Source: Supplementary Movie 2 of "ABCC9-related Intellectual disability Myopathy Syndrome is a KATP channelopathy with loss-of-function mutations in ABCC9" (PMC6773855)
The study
ABCC9 encodes SUR2, a regulatory subunit of ATP-sensitive potassium (KATP) channels. The authors study patients homozygous for an ABCC9 splice-site mutation, and use CRISPR/Cas9 mice and zebrafish with a premature stop in the gene (SUR2-STOP) to ask what SUR2 does in the body.

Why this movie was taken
It is part of the examination of heart function in zebrafish larvae. It shows the ventricular area of a SUR2-STOP mutant at 5 days post fertilization; Supplementary Movie 1 is the wild-type counterpart. Single-panel, greyscale brightfield with no fluorescent marker. Larvae were treated to inhibit pigmentation, anaesthetised with tricaine, mounted in agarose in dorsal position and filmed at about 28 °C with a high-speed camera at 150 frames per second. The clip is said to cover three entire cardiac cycles, slowed 5-fold. If every camera frame was kept, frames are about 6.7 ms apart (not stated for this file). No clock or scale bar is printed.

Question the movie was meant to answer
How does the ventricle move over the cardiac cycle in a SUR2-STOP larva, and does this differ from wild type?

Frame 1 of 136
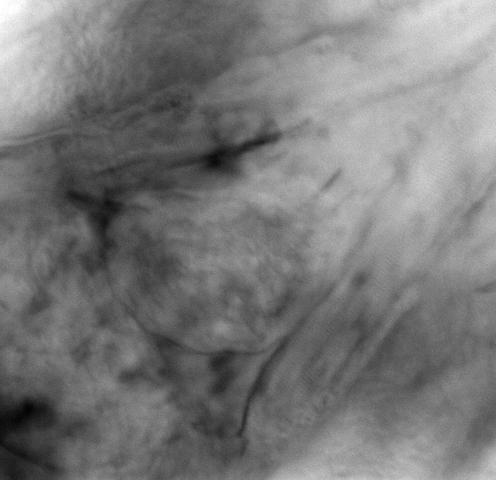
The ventricle is the thick-walled pump of a two-chambered heart. At 5 days its cardiomyocytes form a compact wall with early trabeculae inside, enclosed by the pericardium. In zebrafish generally, blood enters from the atrium through the atrioventricular valve; an action potential then spreads through the ventricular myocytes, calcium enters, the wall shortens, and blood leaves through the bulbus arteriosus. Repolarisation and calcium removal let the wall relax and refill.

KATP channels tie membrane voltage to metabolism: they open when ATP falls relative to ADP, let potassium out and shorten the action potential. SUR2 is the regulatory subunit that senses these nucleotides, and it also acts in vascular smooth muscle. Its loss could therefore alter contraction directly, or indirectly through vascular tone and load. The movie tests how far and how evenly this mutant ventricle contracts and refills.

Here the ventricle looks rounded and fairly full, its thin, smooth outer border bowed outward toward the surrounding pericardial tissue, with mottled texture inside that is probably trabecular muscle and blood cells. This suggests relaxation, probably late filling, but one frame cannot fix the phase, and a poorly emptying ventricle could look similar even in systole. Contrast comes only from tissue density and refraction, so the inner wall is hard to trace.

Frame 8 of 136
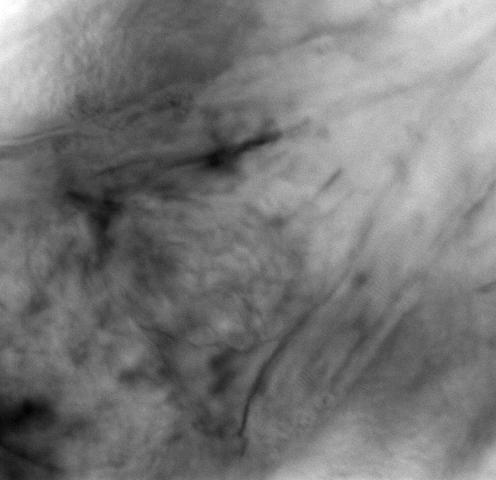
The ventricle has probably passed from the end of filling into early systole. Its rounded lower border stays almost unchanged for about 20 ms, then pulls inward: the smooth curve becomes uneven and shallower, and the margin on the side of the brighter tissue starts to draw in. The side wall by the pigment-like cell does the opposite and bulges slightly outward. Surrounding tissue and the pigment-like cells stay put, so this is the heart's own movement rather than drift of the larva.

Underneath, depolarised cardiomyocytes are presumably taking in calcium and shortening. A wall that draws in on one side while it bows out on another suggests uneven onset of tension, with regions that shorten first stretching those that follow; rotation of the heart could look similar. The interior texture changes from soft mottling to finer, wavy streaks, which trabeculae crowding together or blood in motion could give, although the outflow valve and ejection are not visible.

Only about a fifth of the shortening that this plane will show has happened so far, about 47 ms in if every camera frame was kept, so it is too early to judge whether losing SUR2 alters contraction.

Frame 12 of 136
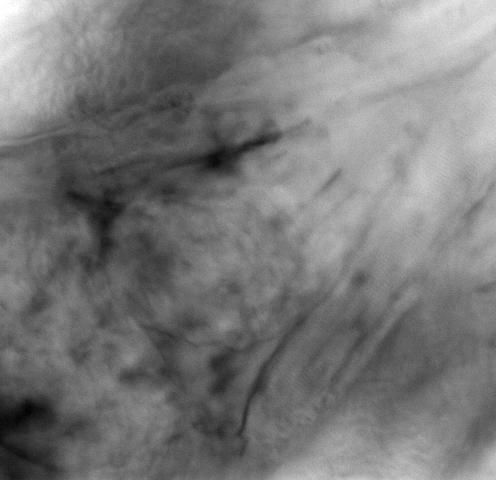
The ventricle is in the fastest part of its contraction. Over about 27 ms (if every camera frame was kept), tissue on the fold-facing side crowds inward, the upper part of the chamber moves toward the centre, and the side wall by the pigment-like cell reverses its early bulge and starts inward. About a third of the beat's in-plane shortening falls in this short interval. The lower border hardly shifts because it moved first and has nearly finished, so that border alone would give a false impression of a pause.

Underneath, the cardiomyocytes presumably carry high calcium and are shortening against the load of the blood they eject, with the fold side and upper wall following the lower wall. Such a spread across the chamber could come from conduction or from regional differences in load; the frames do not separate them.

Inside, the wavy streaks break into grains and soften into diffuse mottling. This could be blood leaving a shrinking lumen, trabeculae packing together, or the wall turning through focus. Nothing here can yet be attributed to losing SUR2.

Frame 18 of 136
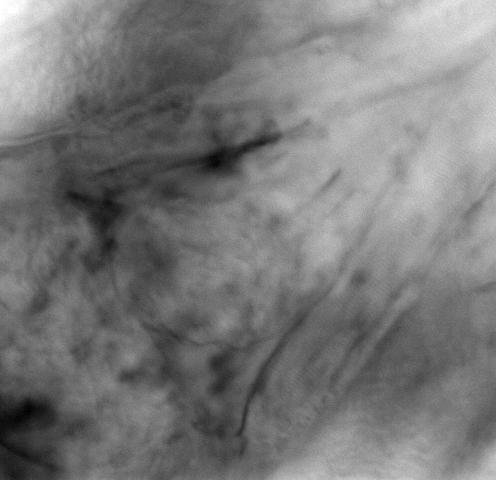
The ventricle is completing its contraction and comes close to its smallest profile in this plane at the end of the interval. For about 40 ms (if every camera frame was kept) its lower border keeps the same shallow curve, but the side wall travels inward by about half of its full excursion and the upper part of the chamber keeps moving toward the centre. The faint edge that emerges beside the lower tip of the pigment-like cell is this side wall drawing away from the cell as it contracts, so it does not mark relaxation.

Cardiomyocytes on the side wall are presumably still shortening after those along the lower border have stopped. Shortening slows through the interval, as expected when calcium starts to fall and most of the blood that will leave has left, although ejection itself is not visible.

Inside, short streaks and grains rearrange from frame to frame and the texture keeps softening; residual blood and moving trabeculae could both contribute. No outward movement has begun, so nothing can be said yet about relaxation without SUR2.

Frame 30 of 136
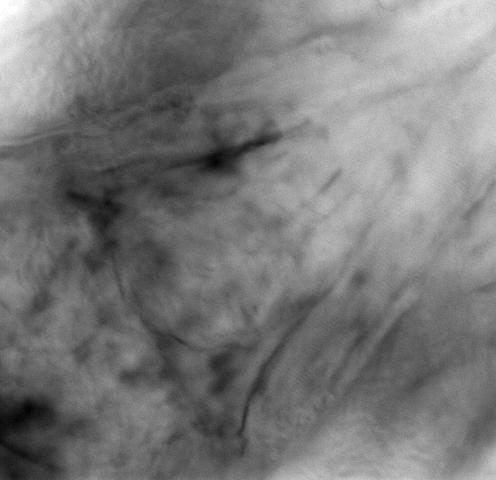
The ventricle reaches its smallest profile, holds it briefly, then starts to refill. Over the first 20 ms or so (if every camera frame was kept) the side wall by the pigment-like cell makes the last of its inward movement; for roughly the next 40 ms the chamber is almost still; only in the last 20 ms does the lower border lose its kinks and move outward. The side wall stays drawn in throughout, and it becomes a clear, continuous line that sweeps into the lower border. The oblique tissue fold on the opposite side stays put, and a darker band gathers against it just as the lower border begins to descend.

A still interval after shortening fits cardiomyocytes that are clearing calcium and losing tension before blood enters. The lower wall then yields first. The band may be tissue displaced by the relaxing heart or an adjoining chamber, but its identity is open, and neither the valve nor inflow is visible.

Three cycles in 136 frames make roughly 45 frames per beat, so refilling at this point is expected. The mutant ventricle does relax; whether it does so at a normal rate needs the wild-type movie.

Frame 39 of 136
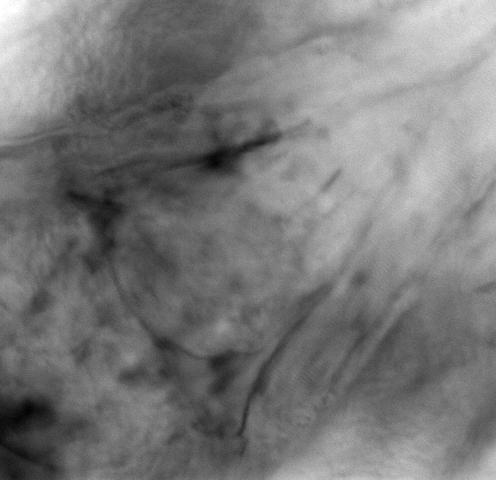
The ventricle is in its first, slower phase of filling, which is led by its lower wall. Over about 60 ms (if every camera frame was kept), that wall moves outward until it borders the dark tissue patch just beyond it, and its kinked contour becomes a smooth, continuous arc. The side wall by the pigment-like cell stays drawn in for most of this time, so the chamber lengthens toward the lower end more than it widens.

Underneath, cardiomyocytes with low calcium are presumably letting blood stretch the wall at low pressure. The lower wall reaches its farthest point here, yet only about half of the chamber's in-plane re-expansion is done by the end, so the profile is not yet that of end-diastole.

In the last two or three frames the pace changes: the side wall starts outward, and the dark band against the oblique fold begins to thin. This could be the onset of atrial contraction, but the band could equally be tissue leaving focus, and no valve or inflow is seen. The lower wall's return near the expected 45-frame beat length shows that this mutant ventricle can re-expand after contraction.

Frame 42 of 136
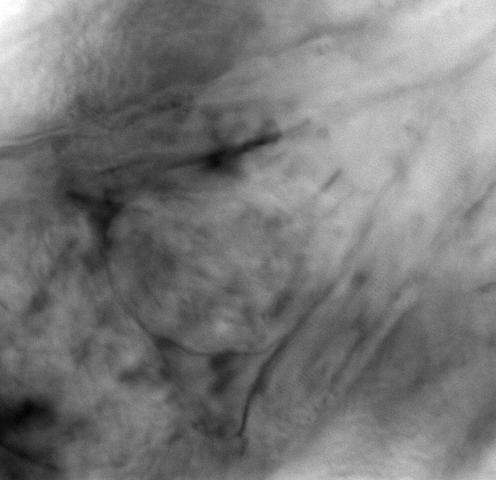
The ventricle takes its main fill in one quick sideways step, probably driven by atrial contraction. Within about 20 ms (if every camera frame was kept), the side wall bows outward toward the pigment-like cell and the lower border extends across to meet the oblique fold, while the middle of that border draws slightly back toward the chamber. An elongated dark band sharpens just inside the fold, perhaps the opposite ventricular wall or trabecular muscle arriving there, so the chamber becomes broader and rounder. About two fifths of the whole in-plane re-expansion happens in these three frames, so this is more than a top-up.

The relaxed cardiomyocytes are presumably being stretched before their next action potential. Slow passive filling lengthened the chamber; the fast step now distends it across its width, as a pulse of blood from the atrium would. The atrium and valve remain unseen, and rotation of the heart could contribute.

Interior streaks coarsen and sharpen as the chamber widens, as incoming blood cells might produce. The mutant wall still yields to late filling, but whether by a normal amount requires the wild-type comparison.

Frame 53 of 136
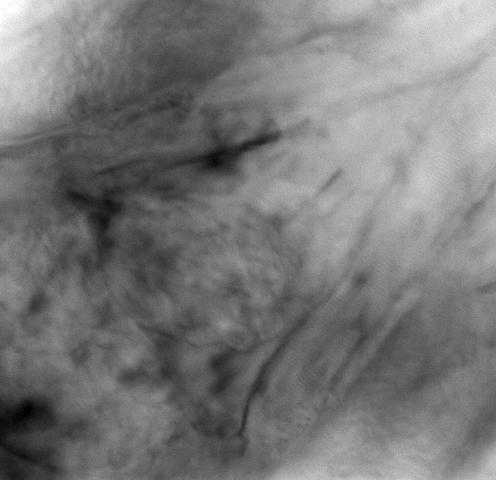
The ventricle has finished filling and begun its second contraction. It holds a full, smooth profile for about 40 ms (if every camera frame was kept), then over roughly the last 35 ms the lower border kinks and draws inward and the dark band inside the oblique fold begins to break up. The side wall by the pigment-like cell moves the other way: it bulges outward to its farthest point and blurs. The fold and pigment-like cells stay still, so the heart itself is moving.

A new action potential has presumably spread through the cardiomyocytes, with calcium entry and tension preceding visible shortening. The lower wall shortens first, and the side wall, not yet shortening or pushed by rising pressure, gives way; the heart turning could add to this. Only about a quarter of the beat's in-plane shortening is done by the end.

Grainy streaks sharpen inside while the outer wall is still almost stationary, so crowding by an inward-moving wall cannot explain their onset; blood that has just entered, or early trabecular shortening, might. The inward kinking repeats that of the first beat about 45 frames earlier, a rhythm near 200 beats per minute at the stated camera rate. Losing SUR2 does not prevent coordinated refilling and contraction here.

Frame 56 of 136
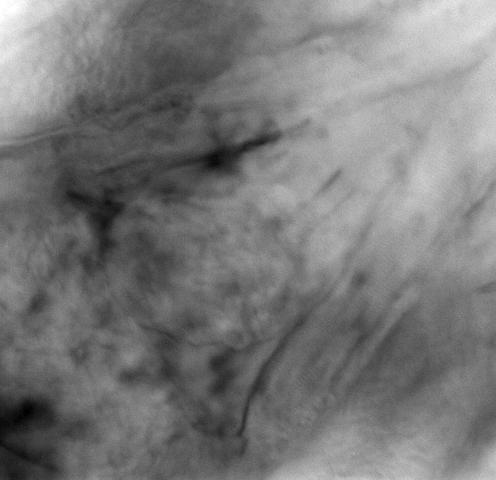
The ventricle enters the steepest part of its second contraction. Across about 20 ms (if every camera frame was kept) the kinked lower border stays almost where it was, having moved first, but the rest of the chamber shortens quickly: the side wall by the pigment-like cell turns from bulging outward to moving in, the upper part of the chamber shifts toward the centre, and the margin facing the oblique fold retreats, leaving a pale gap beside it. About a quarter of the beat's in-plane shortening falls in these three frames.

The cardiomyocytes presumably hold high calcium and are shortening together now, with the side wall catching up after the lower wall. This is when blood would be expected to leave, although outflow is not visible.

Inside, the sharp streaks and grains soften into diffuse mottling. The same sequence came about 45 frames earlier, so the texture change is locked to the beat; blood leaving the lumen or trabeculae turning through the focal plane could cause it. The two beats look alike at this phase, which argues for regular activation in this mutant but says nothing yet about strength relative to wild type.

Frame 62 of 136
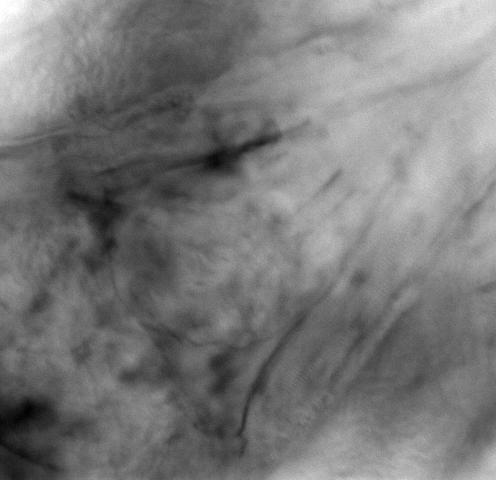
The ventricle keeps contracting and comes close to its smallest profile. Over about 40 ms (if every camera frame was kept), its kinked lower border stays nearly fixed, but the side wall by the pigment-like cell travels inward by about half of its full excursion and the upper part of the chamber moves in as well. The thin edge that appears below the tip of the pigment-like cell is this wall pulling clear of it, while the margin facing the oblique fold blurs into mottling. Roughly two fifths of the beat's in-plane shortening happens here, slowing toward the end.

Cardiomyocytes along the side wall and upper wall are presumably still shortening after the lower wall has stopped, so the whole contraction lasts well over 80 ms and is not the quick inward snap that the lower border alone suggests. Regional differences in activation or load, or a turning of the heart, could give this order.

The same edge appeared at the same phase of the first beat, so the sequence recurs on schedule. That supports regular timing in this SUR2-STOP heart, but not a normal force or ejected volume.

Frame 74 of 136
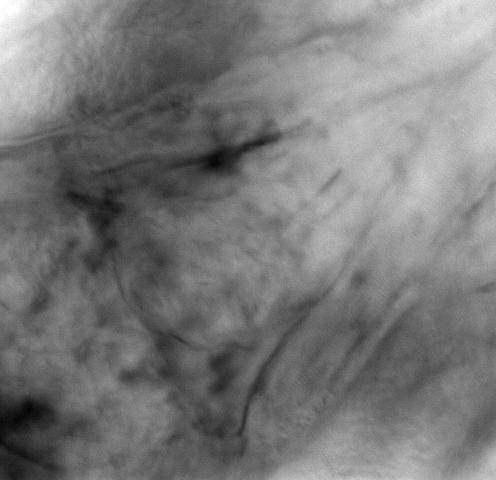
The ventricle ends its second contraction, pauses, and starts its second slow refill. Over the first 20 ms or so (if every camera frame was kept) the side wall by the pigment-like cell makes its last inward movement. The chamber then stays near its smallest profile for about 40 ms, and only in the last 20 ms does the lower border begin to lose its kinks and move outward. The side wall stays drawn in as a continuous line running into that border, and a darker band starts to gather against the oblique fold at the end. The same order came about 44 frames earlier, so slow onset of refilling recurs from beat to beat.

During the still interval the cardiomyocytes are presumably repolarising and clearing calcium, so tension falls before the lower wall yields to blood at low pressure. Interior grains keep rearranging, but inflow cannot be traced.

In vertebrate hearts generally, KATP channels in the muscle membrane stay mostly closed while ATP is plentiful. Losing SUR2 might therefore leave an unstressed beat's timing largely intact, yet this regularity does not establish normal filling or ejection.

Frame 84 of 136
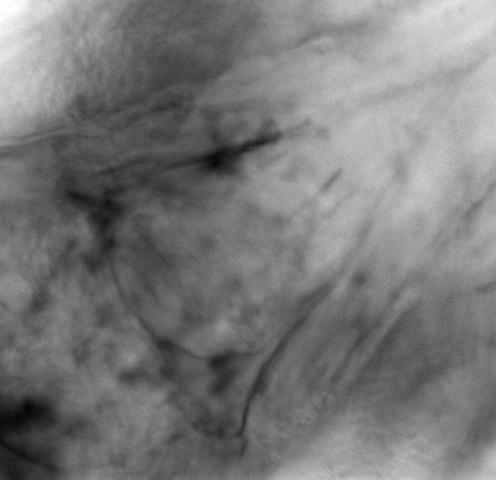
The ventricle fills slowly here, and its lower wall leads. Over roughly the first 20 ms (if every camera frame was kept), that wall loses its remaining kink and moves outward against the dark tissue patch; it keeps moving at a falling rate for the next 45 ms or so, until it reaches its farthest point. The side wall by the pigment-like cell stays drawn in for most of the interval. Such slowing fits a relaxed chamber whose filling pressure is evening out before the atrium contracts.

In the last two or three frames the side wall starts outward, the mottling softens, oblique streaks appear beside that wall, and the dark band by the fold narrows. This is probably the start of atrial filling, though trabeculae rotating into focus could alter the texture, and no valve or inflow is visible. A little under half of the in-plane re-expansion is complete by the end.

A short dark streak mid-chamber stays nearly fixed through most of the interval, so some of the interior texture is probably trabecular muscle or overlying tissue, not moving blood cells. The refilling follows the previous beat's course about 45 frames later, so it remains regular.

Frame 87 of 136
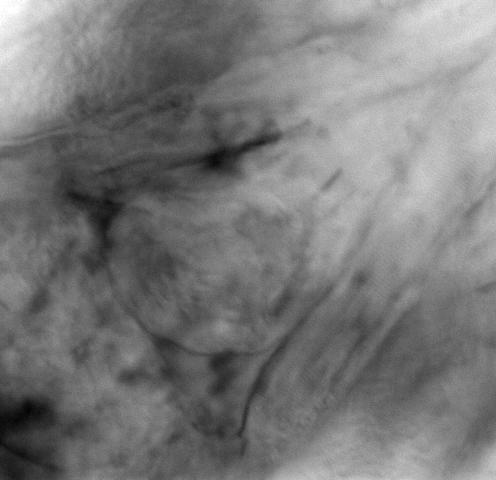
The SUR2-STOP ventricle takes its main fill of the second beat, probably as the atrium contracts. Within about 20 ms (if every camera frame was kept), the side wall bows outward toward the pigment-like cell and the lower arc extends farther toward the oblique fold, while the middle of its lowest part draws slightly back. The chamber therefore becomes rounder, not longer. Close to half of the whole in-plane re-expansion happens in this step.

The dark thickening against the fold fades while a separate elongated band sharpens just inside it, continuing into a fainter curved margin. That band is probably the opposite ventricular wall or its trabecular muscle coming into focus. The fading thickening could be the atrium emptying, but its identity remains unproven.

The same step came 45 frames earlier, so late filling is locked to the beat. Cardiomyocytes are presumably still relaxed and being stretched, and this ventricle seems to depend more on the late, fast push than on the slow filling before it. Rotation, or tension rising before ejection, could also round the chamber.

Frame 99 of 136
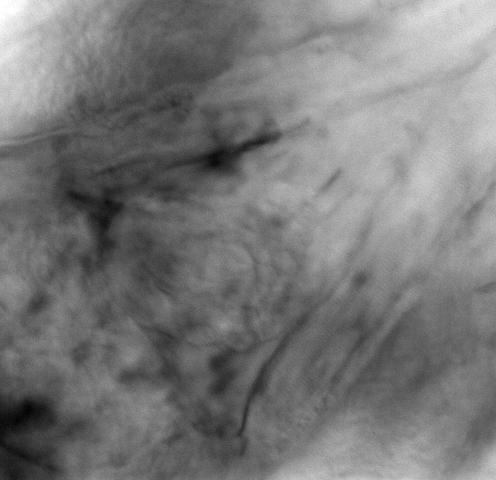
The SUR2-STOP ventricle has begun its third contraction. Its wall stays broad and nearly still for about 25-35 ms (if every camera frame was kept), then over the next 50 ms or so the lower arc kinks and draws inward and the band inside the oblique fold breaks up as that margin starts to retreat. The side wall by the pigment-like cell bulges outward and blurs instead of drawing in, as it did at this phase of the second beat. The previous contraction began about 45 frames earlier, so activation remains regular.

The lower wall seems to shorten first while the side wall is still yielding, presumably because tension rises unevenly across the chamber, or because the heart turns as it contracts. About a third of the beat's in-plane shortening is done by the end. Fine oblique streaks sharpen before the border moves; blood that entered in the fast fill is a likely source, with early trabecular shortening as the alternative.

By the end, curved lines frame a paler rounded area inside the chamber. These could be trabeculae or the inner wall, but twisting through focus could expose them too. Ejection remains unseen, so coordinated shortening here does not establish normal pumping strength.

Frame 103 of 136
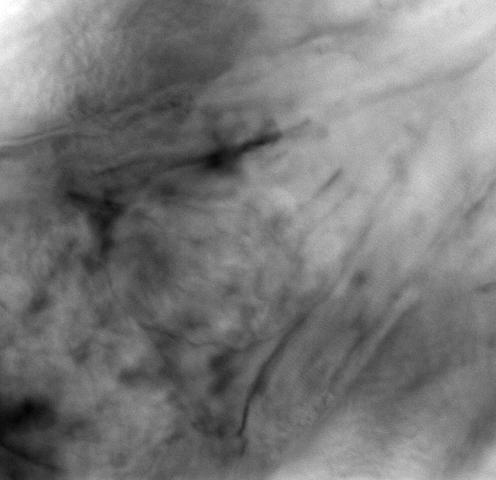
The SUR2-STOP ventricle is contracting at its fastest. Over about 27 ms (if every camera frame was kept), its kinked lower border barely shifts, but the side wall by the pigment-like cell turns inward after its bulge, the upper part of the chamber moves toward the centre, and the margin facing the oblique fold retreats beside a pale, rounded gap. About a third of the beat's in-plane shortening falls here, so the lower border again finishes well ahead of the rest. The cardiomyocytes presumably carry high calcium and are shortening across most of the wall.

The interior changes quickly too: the curved lines around the paler area break up within one or two frames and give way to diffuse mottling. A contracted lumen should outlast them, so trabeculae sweeping through focus or moving blood are likelier than a closing inner wall.

Sharp texture softening behind a steady lower border also came in the first two contractions, so all three beats share this sequence. That supports regular activation, but ejected volume remains unmeasured.

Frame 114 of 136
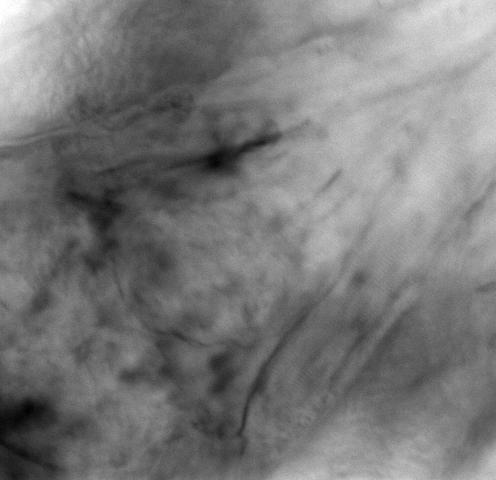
The SUR2-STOP ventricle finishes its third contraction and then holds its smallest profile. For about the first 45 ms (if every camera frame was kept) the kinked lower border barely moves, but the side wall below the pigment-like cell travels inward by more than half of its full excursion and the chamber completes the last third of its in-plane shortening. Over the next 25 ms or so everything is nearly still: the side wall remains as a thin curve running down to the lower border, which is still kinked and not displaced outward, and the margin facing the oblique fold is indistinct.

The clearer side wall therefore marks late shortening, not early relaxation. In the still interval cardiomyocytes are presumably repolarising and clearing calcium, so tension can fall before volume rises.

A dark spot and a pale patch inside the lower chamber hold their places through most of the interval, so this coarse texture is more likely trabecular muscle or wall than moving blood cells. All three beats show the lower border leading and the side wall following, which supports repeatable timing without measuring relaxation rate.

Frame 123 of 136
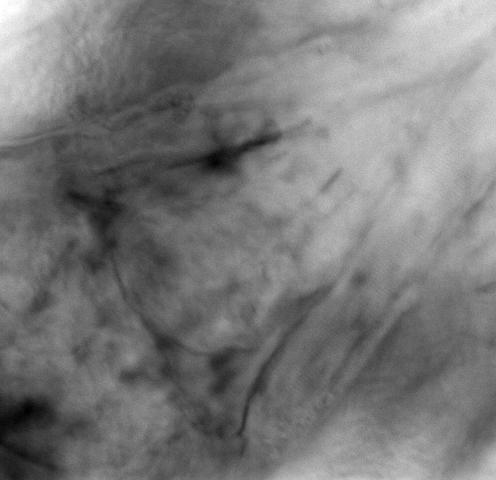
The SUR2-STOP ventricle is refilling after its third contraction, its relaxed lower wall probably yielding to blood entering at low pressure. For about the first 20 ms (if every camera frame was kept) the wall stays put; over the next 40 ms the lower border loses its kink, becomes an arc and moves outward by more than half of its full excursion, toward the dark tissue patch. The side wall below the pigment-like cell stays drawn in and joins it in one continuous curve, so filling begins at the lower end of the chamber. Regained sharpness may exaggerate the change, but the changed shape argues against focus alone.

The pale patch and short streaks just inside the lower wall persist and shift outward with it, which strengthens the case for trabecular muscle over free blood cells.

A dark wedge builds against the oblique fold about 45 frames after it last appeared, and it does so as the lower wall starts outward. It could be the atrium or tissue displaced by the relaxing heart. Cardiomyocytes have presumably cleared most of their calcium. Early relaxation is thus repeatable across all three beats, though whether its speed is normal needs the wild type.

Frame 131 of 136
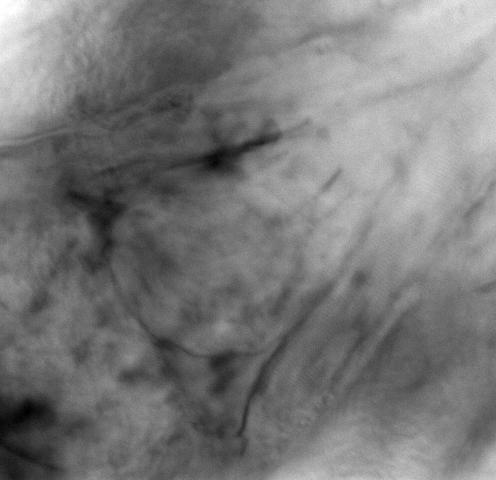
The SUR2-STOP ventricle finishes its slow fill, then takes a quick, larger one, probably as the atrium contracts. For about the first 35 ms (if every camera frame was kept), its lower wall still creeps outward at a falling rate and the side wall hardly moves, as expected when cardiomyocytes are relaxed and little pressure drives inflow. Over the next 20 ms or so, the side wall bows toward the pigment-like cell and the lower arc reaches across to the oblique fold, while its lowest part does not descend. This short step adds about as much in-plane expansion as all the slow filling before it, and it has not finished.

The dark wedge against the fold thins during this same widening, and an elongated band appears inside it, probably ventricular wall or trabecular muscle. This reciprocal change, now seen in three beats, fits an atrium emptying into the ventricle, but the expanding ventricle could simply displace or cover neighbouring tissue.

The pale patch near the lower wall persists throughout, again favouring fixed muscle over blood cells. The slowing and the late step recur at about 44-45 frames, so filling remains regularly timed without SUR2; the volume added is unmeasured.

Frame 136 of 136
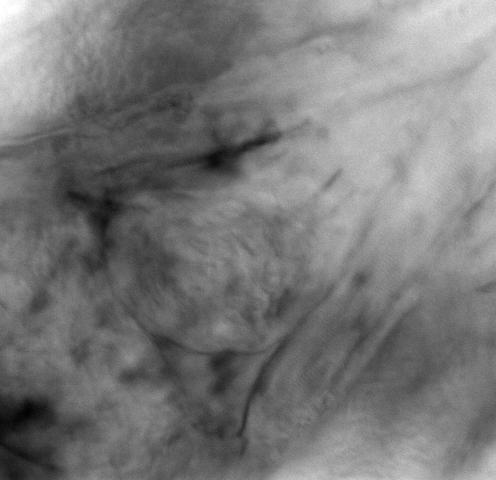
The SUR2-STOP ventricle completes its third filling and arrives at end-diastole, probably on the verge of a fourth contraction. Over about the first 20 ms (if every camera frame was kept), the fast fill goes on: the side wall settles farther out toward the pigment-like cell and the middle of the lower border draws slightly back, so the chamber keeps rounding. In the last 10-15 ms the outline is nearly still, with the lower border a smooth arc and no inward kink. About a third of this beat's in-plane re-expansion falls in this interval.

Inside, fine oblique streaks sharpen and the band beside the fold becomes darker and broader, before any visible shortening. Because the streaks appear as the chamber widens, blood that has just entered is a likely source; stretched trabeculae coming into focus or early tension in activated cardiomyocytes could contribute. The persistent pale patch near the lower wall again suggests that some of the texture is muscle.

The clip thus closes on the full profile it began with. This mutant heart contracts and refills regularly across three beats, but whether its amplitude or filling differs from normal needs measurement against the wild type.

